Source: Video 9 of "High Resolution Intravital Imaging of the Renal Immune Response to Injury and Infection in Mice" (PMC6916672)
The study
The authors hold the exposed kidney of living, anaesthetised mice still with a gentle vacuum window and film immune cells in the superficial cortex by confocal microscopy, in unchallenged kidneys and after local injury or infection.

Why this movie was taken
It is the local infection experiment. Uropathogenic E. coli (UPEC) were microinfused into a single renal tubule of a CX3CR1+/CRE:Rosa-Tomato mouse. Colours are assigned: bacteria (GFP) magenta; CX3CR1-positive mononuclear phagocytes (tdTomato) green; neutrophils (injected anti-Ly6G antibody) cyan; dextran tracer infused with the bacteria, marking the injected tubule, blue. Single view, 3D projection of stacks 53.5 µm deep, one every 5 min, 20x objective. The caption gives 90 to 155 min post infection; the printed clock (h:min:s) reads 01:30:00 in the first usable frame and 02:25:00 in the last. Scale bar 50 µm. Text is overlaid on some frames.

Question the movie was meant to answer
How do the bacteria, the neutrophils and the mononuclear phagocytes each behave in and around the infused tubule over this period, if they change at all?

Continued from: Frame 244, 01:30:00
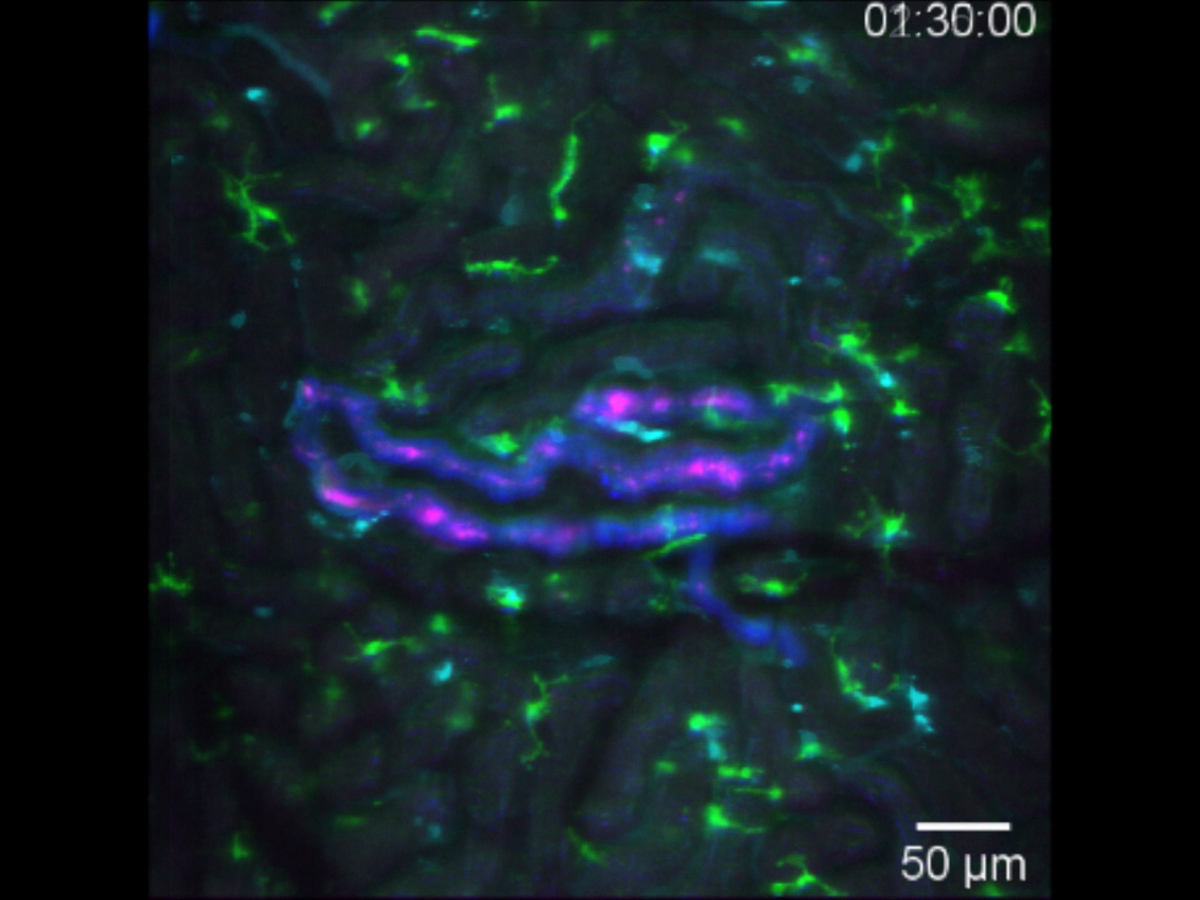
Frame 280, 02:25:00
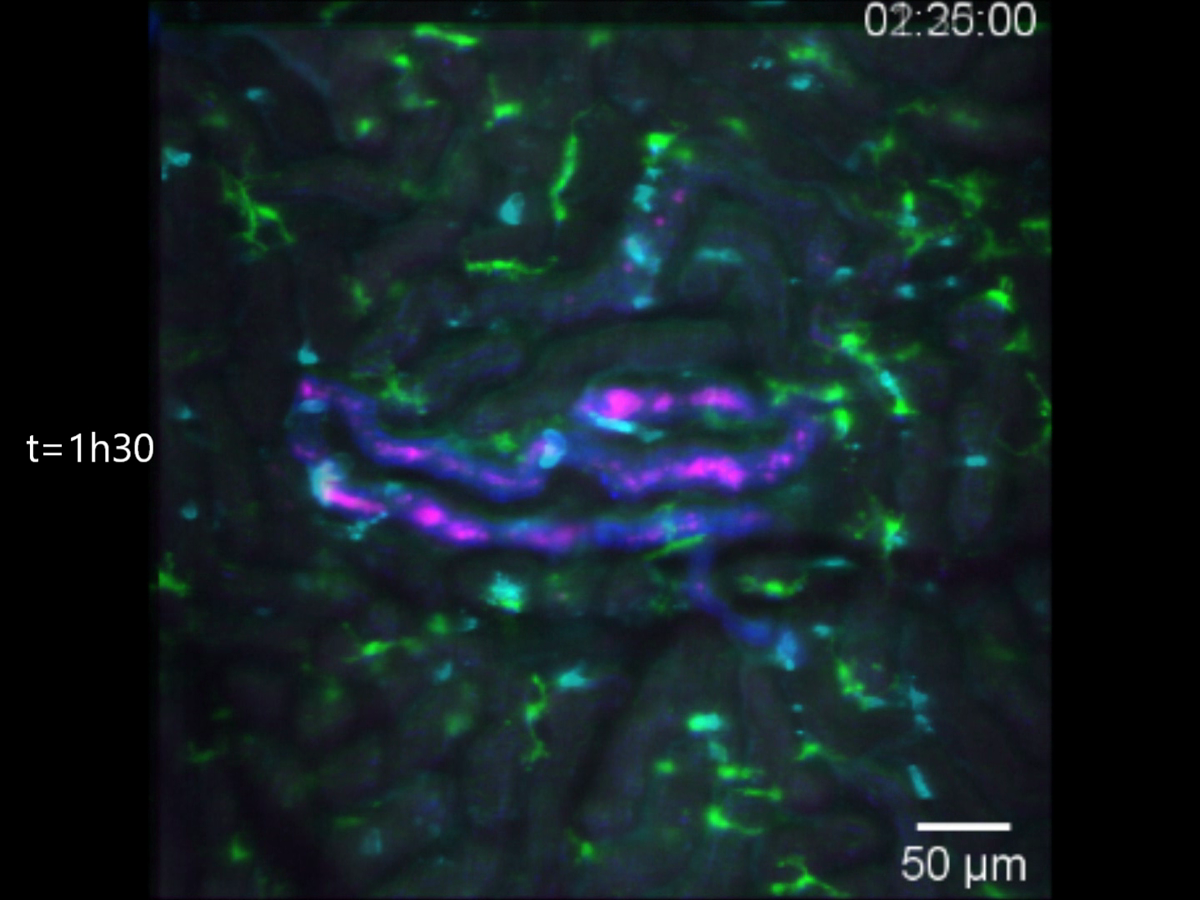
The infection at 02:25 holds more neutrophils and stronger UPEC signal than at 90 min, in a comparison that fades directly between the two stacks, so the intensifying signal is not a real-time surge. The outer bend gains a large neutrophil mass against its UPEC focus, the middle-limb kink and upper corner gain cells, and the file along the faint loop lengthens. Neutrophils also appear in uninfected cortex and leave other sites there, so general trafficking probably adds to local attraction.

UPEC foci brighten in place while dextran weakens, most clearly along the upper and lower limbs. This supports bacterial growth with tracer washout, epithelial processing or bleaching, though a focal shift could contribute. Most CX3CR1-positive bodies keep their positions, but those at the middle-limb kink, on the upper limb and under the cluster fade as the later stack comes in, a local loss that distant phagocytes largely escape.

The specks under the outer bend and a small Ly6G patch beside the phagocyte below the lower limb were already present at 90 min; that patch has since grown about sixfold. The fixed diffuse patch over the lower limb is CX3CR1-positive signal on dextran, not a neutrophil.

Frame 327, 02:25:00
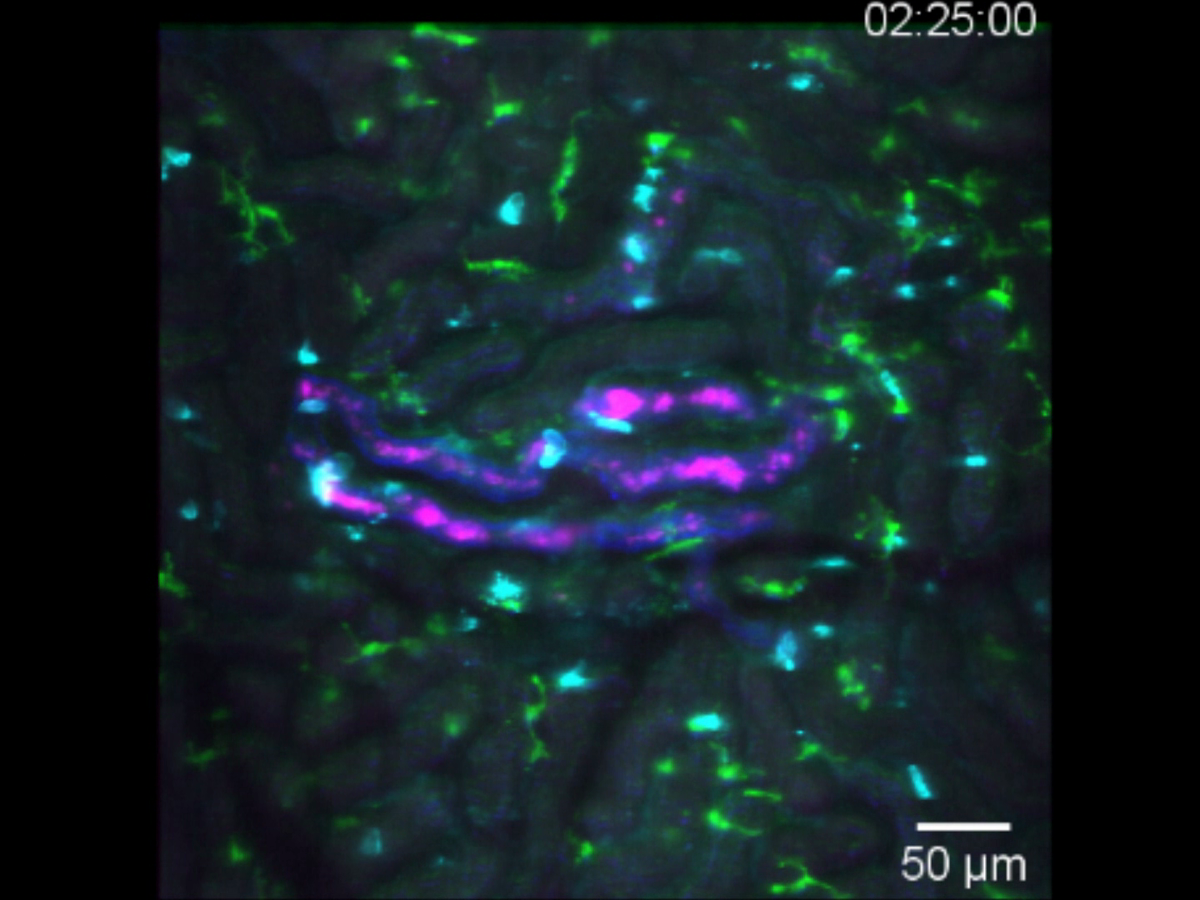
No new biological time passes: the 90-min stack finishes fading out and leaves the 02:25 state, so signals that disappear here were lost at some point over the preceding 55 min.

Neutrophils at 02:25 are both more numerous and redistributed: their area has risen about fourfold within 20 µm of the infected loops and about twofold in distant cortex. Those at the outer bend, upper corner, middle-limb kink and faint loop remain sharp, while several near the phagocytes beyond the side branch vanish, showing that they belonged to the earlier stack. Together with new cells in uninfected cortex, this fits a general rise in trafficking with holding at a few infected sites.

Dextran drops clearly in the side branch, where UPEC are sparse, by more than half. Tracer loss therefore is not just masking by brighter bacteria; washout, epithelial processing or bleaching could explain it.

CX3CR1-positive bodies stay dispersed. Distant ones dim by about a quarter, compatible with bleaching or small depth changes, but several beside the infected limbs lose most of their signal or break into specks, which suggests local damage, rounding or displacement in depth.

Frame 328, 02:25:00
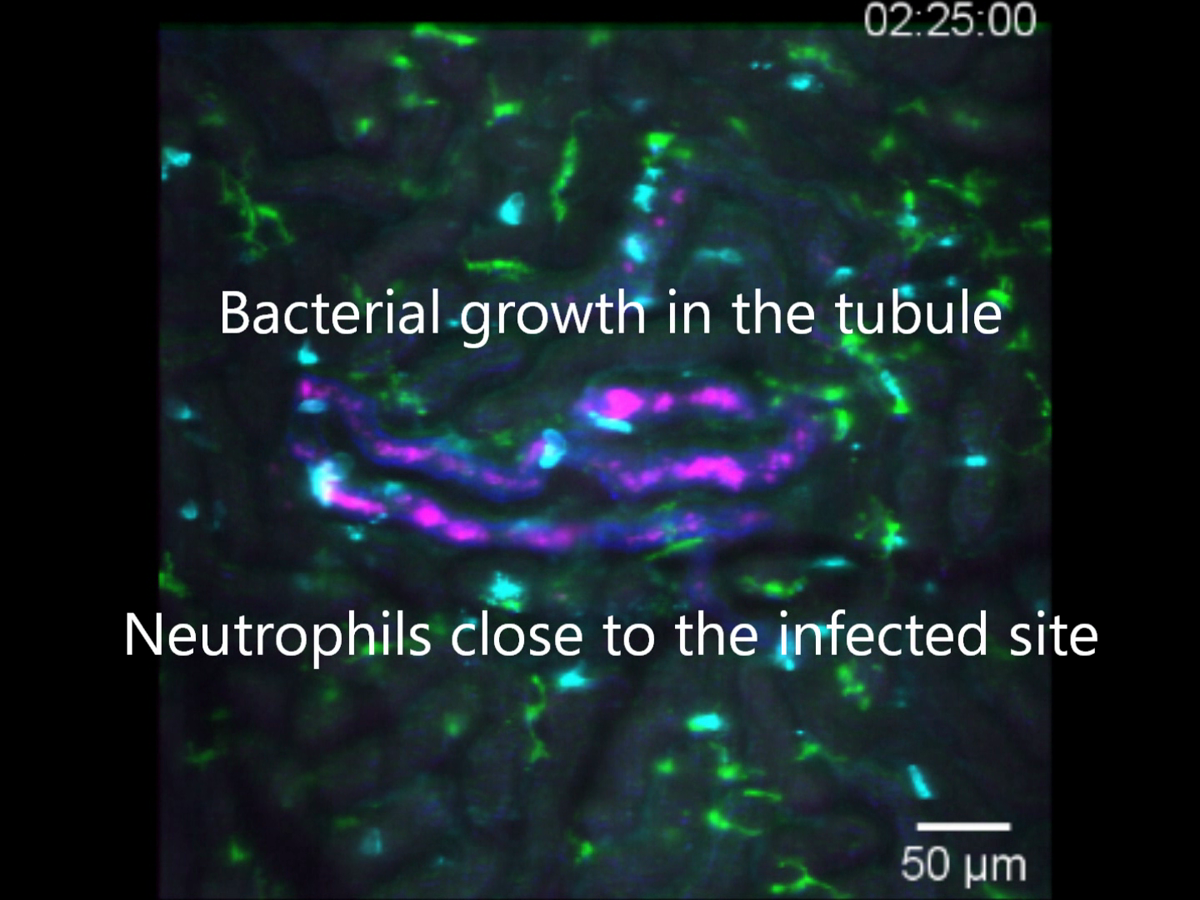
No biological time passes: this is still the 02:25 stack, so the unchanged cells do not show stable adhesion. The authors now label the outcome as bacterial growth in the tubule and neutrophils close to the infected site.

Growth is the likeliest reason the UPEC foci were brighter than at 90 min. Their bright area rose at nearly every stack, about 2.6-fold over 55 min, while the surrounding background stayed constant. In other work UPEC doubling was estimated at about 37 min in mouse bladder and 22 min in patients' urine [PMC5844997], so 55 min allows at least one division, and daughters that stay put would thicken foci in place, as seen in the elongated, nearly continuous patches along the lower limb. GFP brightness is not a cell count, though, and a focal shift could contribute.

"Close" fits the neutrophils well: they lie at the outer bend, kink and upper corner and beneath the brightest focus, probably held by local cues, but luminal entry remains unproven. The label leaves out mononuclear phagocytes, which do not gather at the tubule; several beside it have instead dimmed or fragmented.

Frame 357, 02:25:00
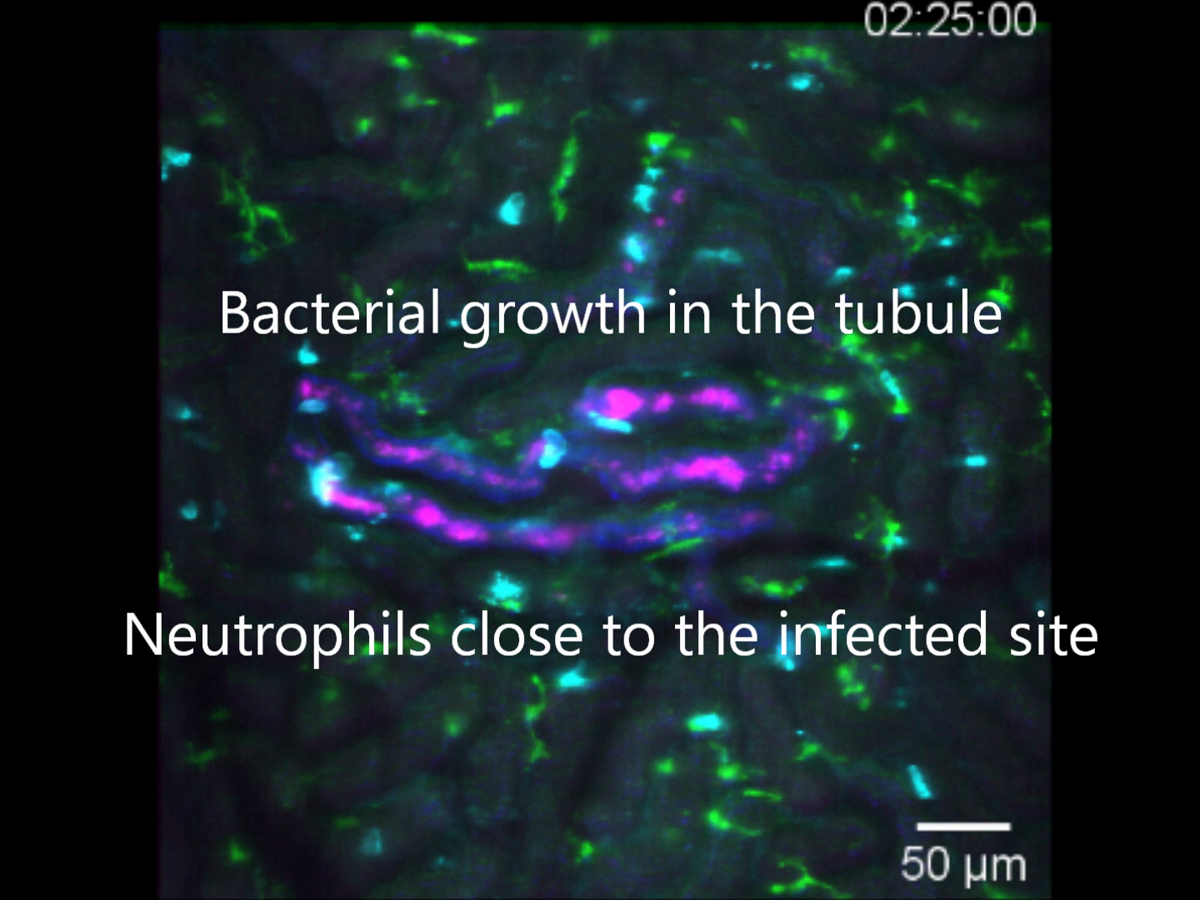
The infection does not advance here: this is still the 02:25 stack, so the unchanged UPEC, neutrophils and phagocytes do not show persistence or arrest.

The stack does suggest how UPEC sit within the tubule. Along the middle limb, GFP runs as a narrow line down the centre of a wider dextran band, with dextran strongest at either side, so the bacteria probably occupy the lumen while the tracer lies in or against the epithelium. The same arrangement was already present, less sharply, at 90 min. In other work, dextran co-infused with UPEC outlines the proximal tubule because the epithelium endocytoses it [PMC3044688], although bright GFP also masks tracer in the centre. Adhesion and luminal growth can go together: in that work P fimbriae bind the epithelium, type 1 fimbriae help hold bacteria in the centre of the lumen, and the colony later obstructs filtrate flow. A growing plug would also stay in place.

The neutrophils at the outer bend and kink overlap this band. They are well placed to respond to signals from the epithelium, but the projection cannot show whether any have crossed it.

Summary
The infected nephron's lumen holds UPEC behind an epithelial barrier, while peritubular capillaries and interstitium supply neutrophils and house resident mononuclear phagocytes. At 01:30 UPEC form patchy foci along the dextran-marked loops, and few neutrophils lie nearby. GFP then rises through the whole hour in the same places, slowly at first and faster after 02:00, reaching about 3.5 times its bright area by 02:35, most likely through growth, while dextran fades. Neutrophils come and go between 5-min stacks, with displacements compatible with crawling at roughly 6 to 9 µm/min. They increase about sixfold within 20 µm of the loops and about twofold in distant cortex, so recruitment is partly general but becomes locally enriched from 02:05 to 02:10. Ly6G signal persists and enlarges at the outer bend from 02:05 to 02:35, probably because adhesion or chemoattractants hold cells there; at the middle-limb kink and upper corner the visitors turn over. CX3CR1-positive bodies do not converge, and several beside the infected limbs dim or fragment. No UPEC focus is visibly cleared.

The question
The movie answers it largely. UPEC persist and probably multiply in place, including under the neutrophils at the bend. GFP is not a cell count, and focal depth may have shifted, but the rise is steady and the background constant. Neutrophils are mobile and accumulate locally, most clearly at the outer bend. Mononuclear phagocytes stay where they are as a network. The movie does not show whether neutrophils enter the lumen or engulf UPEC, because the projection stacks depths. Without a sham-infused tubule filmed for neutrophils, attraction by bacteria cannot be separated from a response to microinfusion.

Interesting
About five CX3CR1-positive cells within about 30 µm of the infected limbs lose most of their tdTomato, while most distant cells keep about three quarters and some neighbours are unchanged. Two break into specks from 02:20. They may be dying or pushed out of depth. The loss is fairly certain, the cause is not; a death marker and single-plane imaging would test it.

One of these phagocytes, below the lower limb, gathers Ly6G signal from 02:10 to 02:15, about sixfold its 90-min level, and holds it to 02:35 while its own signal falls to about a fifth. Neutrophils arrive before it fades, so they could damage it, clear it, or follow a signal from a cell already failing. Another pair 65 µm from the tubule also holds without such loss. Confidence in the sequence is moderate, in the cause low.

Ly6G-positive bodies line up along the faint dextran-bearing loop, from one or two to about four by 02:25, as its scattered UPEC specks brighten. Even sparse bacteria might hold neutrophils in a capillary. A vessel label and faster stacks would help; in other work peritubular flow falls around infected tubules within hours [PMC3044688].

Dextran fades by more than half even in the side branch where UPEC are sparse. Washout, epithelial processing and bleaching all fit; a tubule given dextran alone would separate them.

